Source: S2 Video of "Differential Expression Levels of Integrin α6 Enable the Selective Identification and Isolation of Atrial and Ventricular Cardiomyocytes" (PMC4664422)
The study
The authors look for cell surface markers that could be used, without any transgene, to sort heart muscle cell subtypes from mouse hearts. They stain dissociated hearts with antibodies, sort the cells by flow cytometry and test the sorted fractions by staining, gene expression and patch clamp.

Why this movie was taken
It is part of the check on cells after sorting. Hearts of wild-type (CD1) mouse embryos at day E15.5 were dissociated, labelled with antibodies against ERBB-2 and integrin α6 (ITGA6), and sorted. This movie shows the ERBB-2-positive/ITGA6-high fraction; a companion movie shows the ITGA6-low fraction. Cells were plated on fibronectin-coated dishes and filmed 24 h later. It is a single greyscale panel that appears to be transmitted light, with no fluorescent marker displayed. The recording lasts 10 s in 87 frames, so about 0.11 s per frame if evenly spaced. No clock or scale bar is printed, and the pixel size is not given.

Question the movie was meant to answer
What condition are the sorted cells in one day after plating, and do they show any spontaneous activity over a few seconds?

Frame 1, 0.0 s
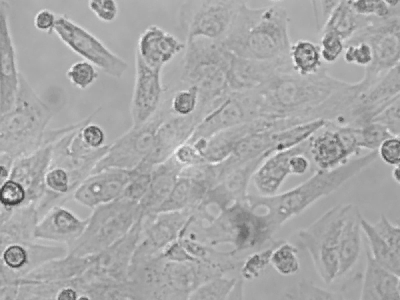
These are fetal mouse heart cells, sorted by two surface proteins: ERBB-2, the co-receptor through which heart muscle receives neuregulin signals, and integrin α6, a laminin receptor. Fetal cardiomyocytes are known to depolarise spontaneously. Calcium enters through membrane channels, triggers further release from the sarcoplasmic reticulum and makes the myofibrils shorten. Where gap junctions have re-formed, one cell's beat can recruit its neighbours. Ten seconds at about nine frames per second should reveal such twitches, and so test whether sorting left the excitation and contraction machinery working.

One day after plating, many cells have survived and gripped the fibronectin, probably through integrins other than α6. They have spread into thin, polygonal or elongated cells with oval nuclei and visible nucleoli, and in the centre they form a nearly continuous sheet with small gaps, close enough for mechanical and perhaps electrical coupling. Others lie alone on bare substrate, including a rod-like cell. Scattered round, dark-edged cells, some with knobbly surfaces, have not spread; they are probably dying, dead or poorly attached. No striations are resolved, so shape alone cannot prove that every spread cell is muscle, and a single frame cannot show whether any cell beats.

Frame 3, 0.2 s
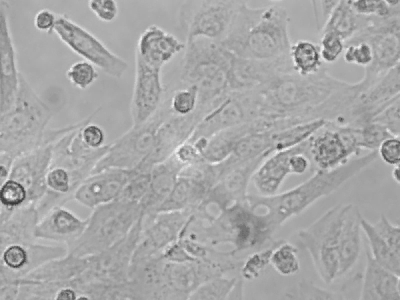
Much of the sheet is moving together, probably relaxing from a contraction that was under way when filming began. The bright-centred round cell at the sheet's flank and its darker neighbour glide toward the interior by about 3% of a cell width, while spread cells in the crowded centre and in the sheet's other flanks also shift, in different directions. The isolated rod-like cell and the knobbly round cell on bare substrate hold their place, so drift of the whole field is an unlikely cause.

If myofibrils are lengthening as calcium is pumped back into the sarcoplasmic reticulum, neighbours joined by shared junctions would return together and passive round cells would be carried along. Crawling is too slow to show on this time scale. A single return does not yet prove a beat: that needs a fresh pull and a second return at the same places.

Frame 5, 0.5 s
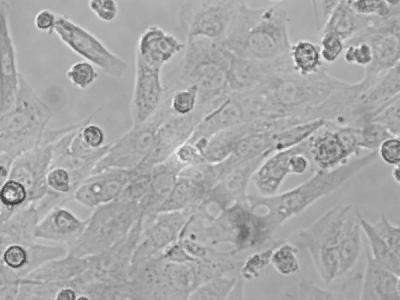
The sheet finishes relaxing and comes to rest. The bright-centred round cell and its darker neighbour cover the last part of their return by about 0.35 to 0.45 s, more slowly than before, and the spread cells elsewhere have by then nearly stopped. A decelerating return over several tenths of a second fits calcium being cleared and cross-bridges detaching, and makes the tail of a contraction the best reading of the first frames. The muscle is now probably in diastole, with slack myofibrils until the next depolarisation.

One cell departs from this. At 0.5 s the triangular cell beside the small gap shifts by a small amount around its nucleus, although the cells around it are almost still. This could be a weak twitch of its own, from a depolarisation or calcium release that did not spread to its neighbours. A local change of focus is less likely because the surrounding cells stay unchanged.

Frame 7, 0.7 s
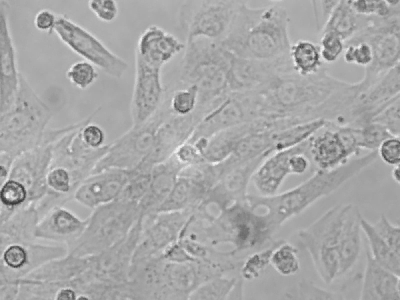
The sheet stays at rest. The round cells lying on or beside it are not tugged, the edges of the gaps keep their spacing and the crowded centre is still, so the sheet shows no contraction here. The triangular cell has returned to its resting shape by 0.6 s, so its shift lasted no more than about 0.2 s and reversed, as a brief twitch would. It did not set off its neighbours, which suggests that this cell is poorly coupled to them or was too weakly excited to recruit them.

If the other cells are cardiomyocytes between beats, their cytosolic calcium is probably low and their myofibrils relaxed while the membrane potential is below threshold. Transmitted light cannot separate that state from cells that do not beat, or from electrical activity too weak to produce visible shortening.

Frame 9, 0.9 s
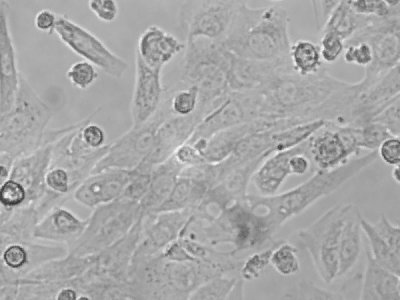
The sheet contracts: after lying still until 0.8 s, most of it moves within about a tenth of a second. The bright-centred round cell and its darker neighbour are carried outward by about 5% of a cell width, and the near tip of the triangular cell goes the same way. A bright-rimmed round cell in the crowded centre also moves outward, while the round cell above it and the small round cell in the opposite flank move the other way. Cells of the cluster across the bare strip shift slightly too. The isolated rod-like cell holds its place, so whole-field drift does not explain this.

Movement this abrupt fits calcium-triggered myofibril shortening, with attached passive cells dragged along, and is far too fast for crawling. The mixed directions suggest that cells in different places pull against each other through shared junctions, so some shorten while others are stretched. Onset within one frame interval across the sheet makes electrical coupling likely, though transmitted light cannot prove it. The early return now looks like the end of a previous beat.

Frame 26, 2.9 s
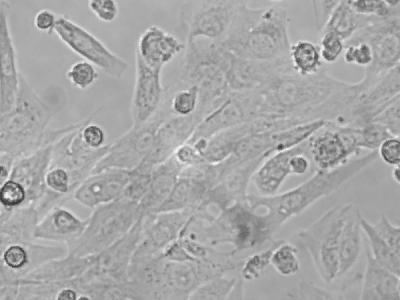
The fetal heart cells are beating: the contraction of 0.9 s reverses within about 0.4 s and recurs from about 1.9 and 2.7 s. These intervals of 0.9 and 0.8 s give roughly 70 beats per minute. Spread cells through the centre and both flanks move each time, and so do the round cells they carry, including the one below the gap.

The cells do not all move in one stroke. At 2.7 s the bright-centred round cell and its darker neighbour are first tugged slightly inward, then thrown outward by 2.9 s. The muscle under that flank probably shortens a little later than the rest, or is first stretched by stronger neighbours. The rapid pull and slower return fit calcium release followed by reuptake.

The triangular cell also shifts near 1.4 and 2.3 s, while the sheet is at rest, so it probably twitches about twice for each beat of the sheet. Cells return to the same positions, so attachments hold. The isolated rod-like cell stays still.

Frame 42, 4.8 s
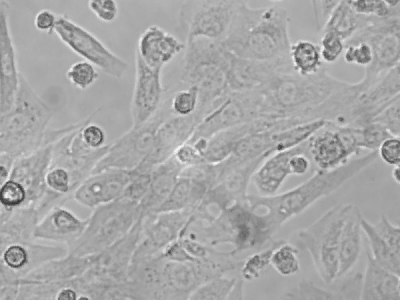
The fetal heart cells keep beating, with contractions starting near 3.7 and 4.5 s. Four intervals since 0.9 s take about 3.6 s, or roughly 67 beats per minute, although single intervals range from about 0.8 to 1.05 s. In the 4.5 s beat the bright-centred round cell is again drawn slightly inward first and reaches its outward position by 4.8 s, when the rest of the sheet is already contracted.

A third round cell, at the outer border, shifts a little toward the bright-centred one as that moves outward. The spread muscle between them is therefore probably shortening and drawing its passengers together. The triangular cell shifts once more near 3.1 s, between beats of the sheet.

The rest between contractions fits calcium being cleared quickly, followed by a slow drift of membrane potential to threshold in some pacemaking cell that cannot be identified here. Gaps and cell shapes are unchanged, so repeated pulling is not dislodging the sheet.

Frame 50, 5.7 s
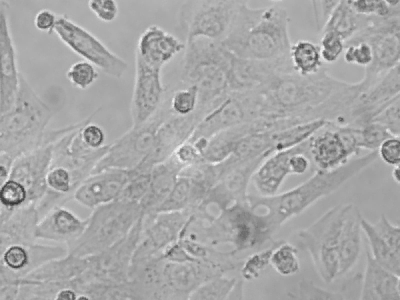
The fetal heart cells complete one relaxation and start another contraction near 5.3 to 5.4 s. The bright-centred round cell and its darker neighbour, still displaced outward at 4.9 s, are back by about 5.0 to 5.1 s. At the next beat they are tugged inward for one frame, lie outward at 5.6 s and are easing back at 5.7 s. The round cell below the gap is jerked toward the gap at the start of this beat, by about 4% of its width. The slower return after an abrupt pull is what calcium reuptake, with myofibrils lengthening as cross-bridges detach, would produce.

Five intervals since 0.9 s take about 4.4 s, or roughly 68 beats per minute.

The isolated rod-like cell stays still. Spread cells and gaps return to where they were, so the contractile cells are pulling repeatedly against stable attachments without visible fatigue. The pacing cell remains unidentified.

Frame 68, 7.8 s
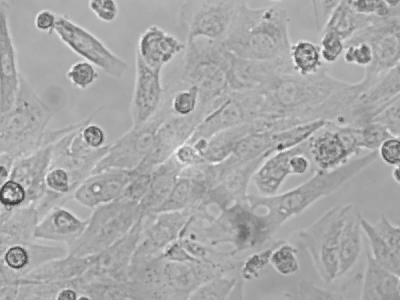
The fetal heart cells pause for longer than before and then contract for longer. The next beat after 5.4 s starts near 6.6 s, an interval of about 1.3 s against 0.8 to 1.05 s until now. The bright-centred round cell then moves farther than in earlier beats and stays displaced until about 7.1 s, and the crowded centre and other flanks also stay displaced longer. A longer diastole probably gave the membrane channels more time to recover and the sarcoplasmic reticulum more time to refill, though one such beat cannot show this. Another beat starts near 7.7 s. Seven intervals since 0.9 s give roughly 62 beats per minute, so the average rate has dropped.

The round cell below the gap starts to creep inward from about 5.7 s. It keeps moving while the sheet rests, so the beats alone do not push it, and its hold on the surface is probably loose. The spread cells keep their places. The isolated rod-like cell remains quiescent, so it is either uncoupled from the beating cells or unable to contract visibly.

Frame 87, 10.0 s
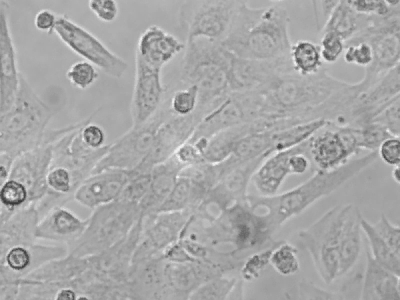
The fetal heart cells make two more beats, near 8.5 to 8.6 and 9.4 to 9.5 s, and end the recording relaxed, so their excitation and contraction cycle still works. In the last beat the bright-centred round cell and its darker neighbour are outward at about 9.7 s and back by 9.8 to 9.9 s. Nine intervals since 0.9 s give roughly 63 beats per minute.

The round cell below the gap creeps farther inward, so most of its change of position since 7.8 s is not relaxation. By 10.0 s it lies about 15% of its width from where it rested early in the recording, and its jumps in these last two beats are larger than before. It is probably rolling or loosely held. The triangular cell again shifts near 8.3 and 9.1 s, between beats of the sheet.

The cluster across the bare strip moves slightly with the sheet, so it is coupled to it, perhaps beyond the view, or pulled by it. Only the isolated rod-like cell shows no beat. Many sorted cells are therefore attached, and a wide sheet of them contracts spontaneously one day after plating, with the pacing source and electrical coupling unproven.

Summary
Fetal heart muscle cells beat spontaneously across most of the sheet throughout the recording. The likely cycle is depolarisation, calcium release that shortens the myofibrils, then calcium reuptake that relaxes them. Neither voltage nor calcium is seen. The movie shows the mechanical result: spread cells and the round cells they carry are pulled within about 0.1 to 0.2 s and return more slowly.

The cells were contracted at 0.0 s and had relaxed by about 0.45 s. Ten beats then start near 0.9, 1.9, 2.7, 3.7, 4.5, 5.4, 6.6, 7.7, 8.6 and 9.5 s, roughly 63 per minute. Motion starts almost together across the sheet, within about a tenth of a second. In most beats the flank by the small gap is first tugged inward, then moves outward 0.1 to 0.2 s later, probably because cells there shorten later or are first stretched by their neighbours.

The spread cells keep their outlines and attachments. The round cell below the gap does not keep its place: it creeps toward the sheet's interior, mostly after about 5.5 s.

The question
The movie answers clearly that spontaneous activity is present, and partly what condition the cells are in. One day after plating, many cells are attached and spread, with visible nuclei, while a minority are round or knobbly and may be dying. The rate resembles the 59 beats per minute reported for wild-type embryonic mouse cardiomyocytes after 4 to 5 days on fibronectin (PMC9866089).

Beating involves the centre and all visible flanks of the sheet, and the cluster across the bare strip moves slightly in time with it. The isolated rod-like cell shows no detectable beat. The companion movie of the ITGA6-low fraction also beats, at about 66 per minute, so rate in one field of each does not separate the fractions. The movie cannot give the fraction of viable or beating cells, identify subtypes or prove electrical coupling.

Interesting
1. The triangular cell beside the gap shifts briefly while the sheet rests, near 0.5, 1.4, 2.3 and 3.1 s and less regularly later. It may fire on its own, or release calcium spontaneously, without recruiting its neighbours. The extra movements are clear though small, the cause a guess. Fast calcium imaging with connexin-43 staining of this cell would test it.

2. Beat intervals range from about 0.8 to 1.3 s, and the contraction after the longest pause, at 6.6 s, lasts longest in every part of the sheet measured. The pause could reflect a shifting pacemaker: in other fetal and neonatal mouse heart cultures the site of origin switches often (PMC9541716). The long contraction could reflect fuller recovery of channels and calcium stores. Only one such beat was recorded. Pacing at set intervals during calcium imaging would test the second idea.

3. The round cell below the gap creeps about 15% of its width and its last two jumps are larger. It moves during rests as well as across beats, so beating alone does not explain it. It may be rolling, loosely attached, or drawn by a neighbour or by fluid flow. Longer filming with and without a myosin inhibitor such as blebbistatin would show whether contraction is needed.

